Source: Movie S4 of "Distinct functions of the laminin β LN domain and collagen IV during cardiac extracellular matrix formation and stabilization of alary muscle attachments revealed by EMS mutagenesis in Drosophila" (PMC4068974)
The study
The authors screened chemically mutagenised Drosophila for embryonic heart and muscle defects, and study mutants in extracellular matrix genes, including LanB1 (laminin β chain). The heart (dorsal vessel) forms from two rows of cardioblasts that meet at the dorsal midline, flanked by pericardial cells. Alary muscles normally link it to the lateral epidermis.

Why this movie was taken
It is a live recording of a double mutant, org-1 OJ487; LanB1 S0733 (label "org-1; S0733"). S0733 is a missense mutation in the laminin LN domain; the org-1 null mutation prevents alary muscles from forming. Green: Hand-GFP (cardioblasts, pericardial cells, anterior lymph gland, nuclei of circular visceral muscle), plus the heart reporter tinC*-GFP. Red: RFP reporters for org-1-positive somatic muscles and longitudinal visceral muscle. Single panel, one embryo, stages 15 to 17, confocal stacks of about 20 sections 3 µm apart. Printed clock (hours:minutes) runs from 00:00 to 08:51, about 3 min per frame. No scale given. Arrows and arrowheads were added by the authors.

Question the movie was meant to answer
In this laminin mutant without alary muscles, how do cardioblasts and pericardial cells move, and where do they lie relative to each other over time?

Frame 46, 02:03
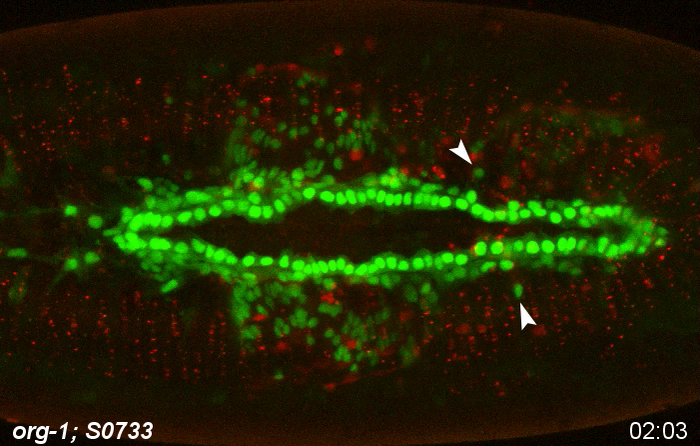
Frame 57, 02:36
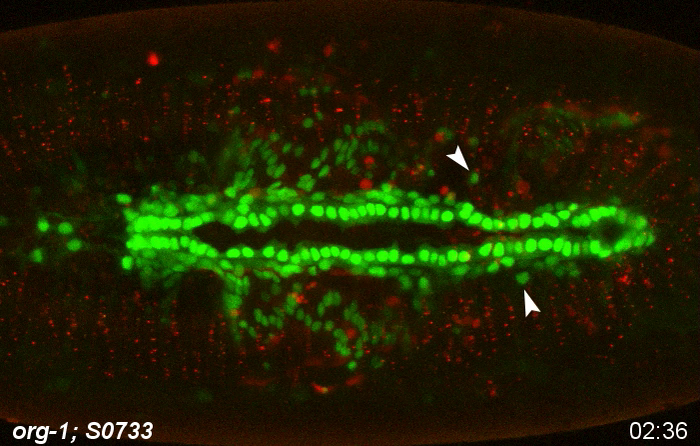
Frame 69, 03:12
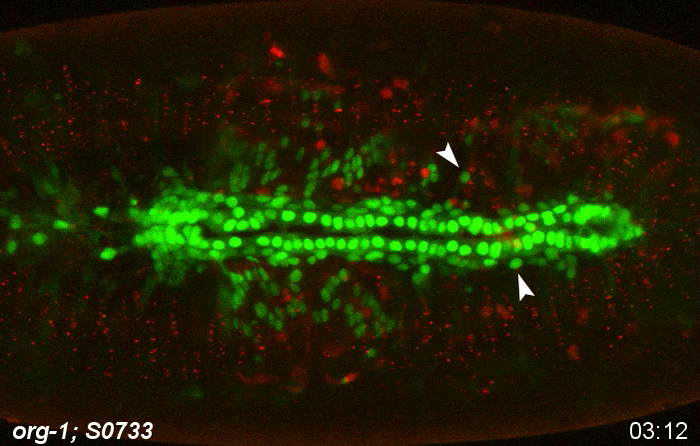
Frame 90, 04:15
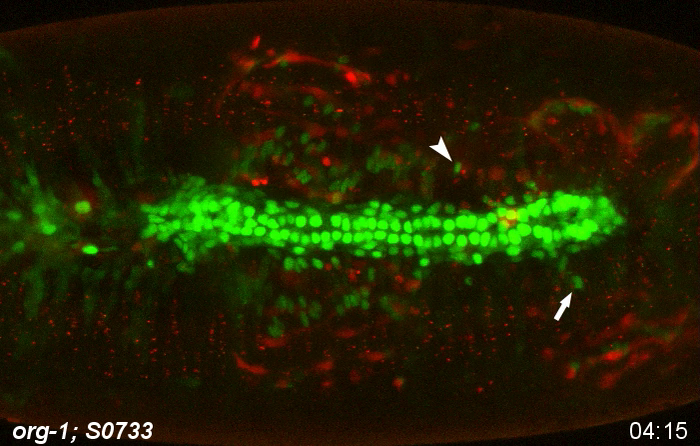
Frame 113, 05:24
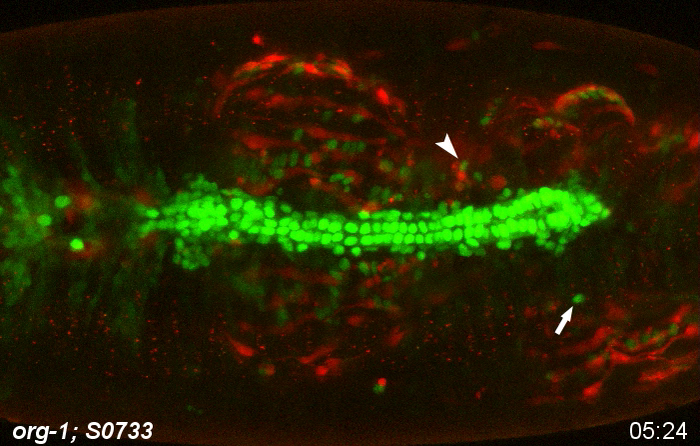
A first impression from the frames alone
A probable pericardial cell left behind for over four hours returns to the heart. The cell loses contact with its row around 01:42 to 01:54, stays lateral for hours, then closes most of the gap between about 06:30 and 06:45 and remains beside the cord. The frames show the late return. The heart had already swung toward it at 05:27 to 05:48, so two steps add up: the heart comes closer, then the cell moves in. This suggests a retained link, directed migration or capture by shared tissue. A simple loss of adhesion would not predict it.

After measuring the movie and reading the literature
Stranded heart-flanking cell ends beside the fly heart
In one fly embryo with faulty laminin and no alary muscles, one of three author-marked, probable heart-flanking cells lay apart from the heart for about five hours and then ended up beside it, mostly because the heart swung over, with a short final shift of the cell whose cause this flat movie cannot show.

Pericardial cells flank the fly heart and are held there by extracellular matrix. This movie shows one embryo with a laminin missense mutation and no alary muscles. Did one arrowheaded, probably pericardial cell leave the heart for hours and return? Cause, depth and identity cannot be tested in this flat, single-embryo movie.

The stranding is real. A dim nucleus separates from behind a bright row nucleus at about 01:42-01:48. Its gap to the heart edge grows from about 36 to 57 pixels by frames 84-91, then shrinks to 14-15 after frame 140, where it stays about 65 minutes.

The late return is mostly the heart's doing. Over frames 104-136 the posterior heart moves 28 pixels toward the cell, and the cell about 4.5 toward the heart. The final step, about 06:30-06:55, supplies only 17-28% of the late closure, though most of what remained. There the cell does move by itself: (-12,+14.5) pixels in frames 136-142, unlike the heart, midgut edge, hindgut or muscle. Much of this runs along the sloping heart and reverses an earlier drift.

The nucleus doubles in brightness during the step while nearby nuclei stay about level, suggesting a change in depth or overlying tissue. Continuity at the step is good; overlaps at frames 47-54 and 112-117 leave some identity doubt.

The late return is one of three marked cells. The lower marked cell approached earlier, during closure, from about 51 to 22 pixels. The arrowed cell stays apart by eye. The control shows no stranded posterior cell by eye; marked cells in the single mutants move off with alary muscles; the early S2 group could not be measured.

Passive apposition is favoured: the heart swings over and the loose cell is then displaced. Against it, no measured tissue carried the cell in the last step, and the larger frame-to-frame movements come after that step, not before. A residual tether or re-adhesion therefore remains possible; active migration has little direct support.

The paper reports lagging and mildly detached cells in this genotype and marks this cell, but the passages and Figure 5 do not mention a return. The nearest outside case is niche cells stranded in a slit mutant, which stayed put. What is new is one cell's later position, a modest case of known looseness.

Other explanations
Residual matrix tether or re-adhesion (about 25%). FOR: independent final shift followed by a steady 14-15 px gap; matrix is reduced and patchy rather than absent in this laminin mutant. AGAINST: no tether visible; gap grew from 36 to 57 px before closing; 1 of 3 marked cells never came back. 
Active directed migration (about 10%). FOR: 19 px shift in about 18 min unlike its surroundings; the lower marked cell moved about 30 px in y while its heart edge moved about 5. AGAINST: no protrusion can be seen, the path is partly along the heart and follows drift away; the lower cell moved during closure, and its motion was not referenced to body wall. 
Identity error or non-pericardial nucleus (about 10%). FOR: overlap with other green nuclei and red bodies at f47-54 and f112-117; dim like deep nuclei until f137. AGAINST: step-by-step continuity at f136-142, origin at the row, authors mark it as one cell.

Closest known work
Nearest: PMC4068974 (opened), the source: same embryo, reports detachment; what is left as new is only that one marked cell later lies beside the heart, and the split into heart swing and cell shift. 
PMC11698496 (opened, passages): in a slit mutant movie two displaced lymph-gland niche cells detach and stay nearly still while the group and cardioblasts move on; similar stranding, different cell type and gene, no return in passages read. 
PMC5936059 (opened, passages): pericardial cells dissociate from larval hearts in pericardin mutants; no return. PMC3305622 (opened, passages): integrin loss redistributes Pericardin around pericardial cells; no return. PMC7259718 (opened, passages): CAP in heart formation; no return. 
Not opened, search listings only: PMC5825839, PMC10822924, PMC13542457. Searches 25, 26, 30-32 and 38 gave no report of rejoining; this is a limited search of open papers.

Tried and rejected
First heart-edge detector lost the edge; second locked onto the opposite row before about f70, so a check is used early. Nucleus swap at f136-142: made unlikely by continuity. Rigid carriage by a measured tissue in the final step: rejected. General brightening: rejected for this step. Onset of twitching as trigger: weakened, since large frame differences follow the step. Automatic S2 gap failed. Back-tracking of the neighbouring cell jumped onto the heart and was discarded, so its drift is by eye. Arrow-cell intensity reads zero because the mask covered it; its gap was not measured. First lower-cell bins (116 then 46 px) are unstable and not used.

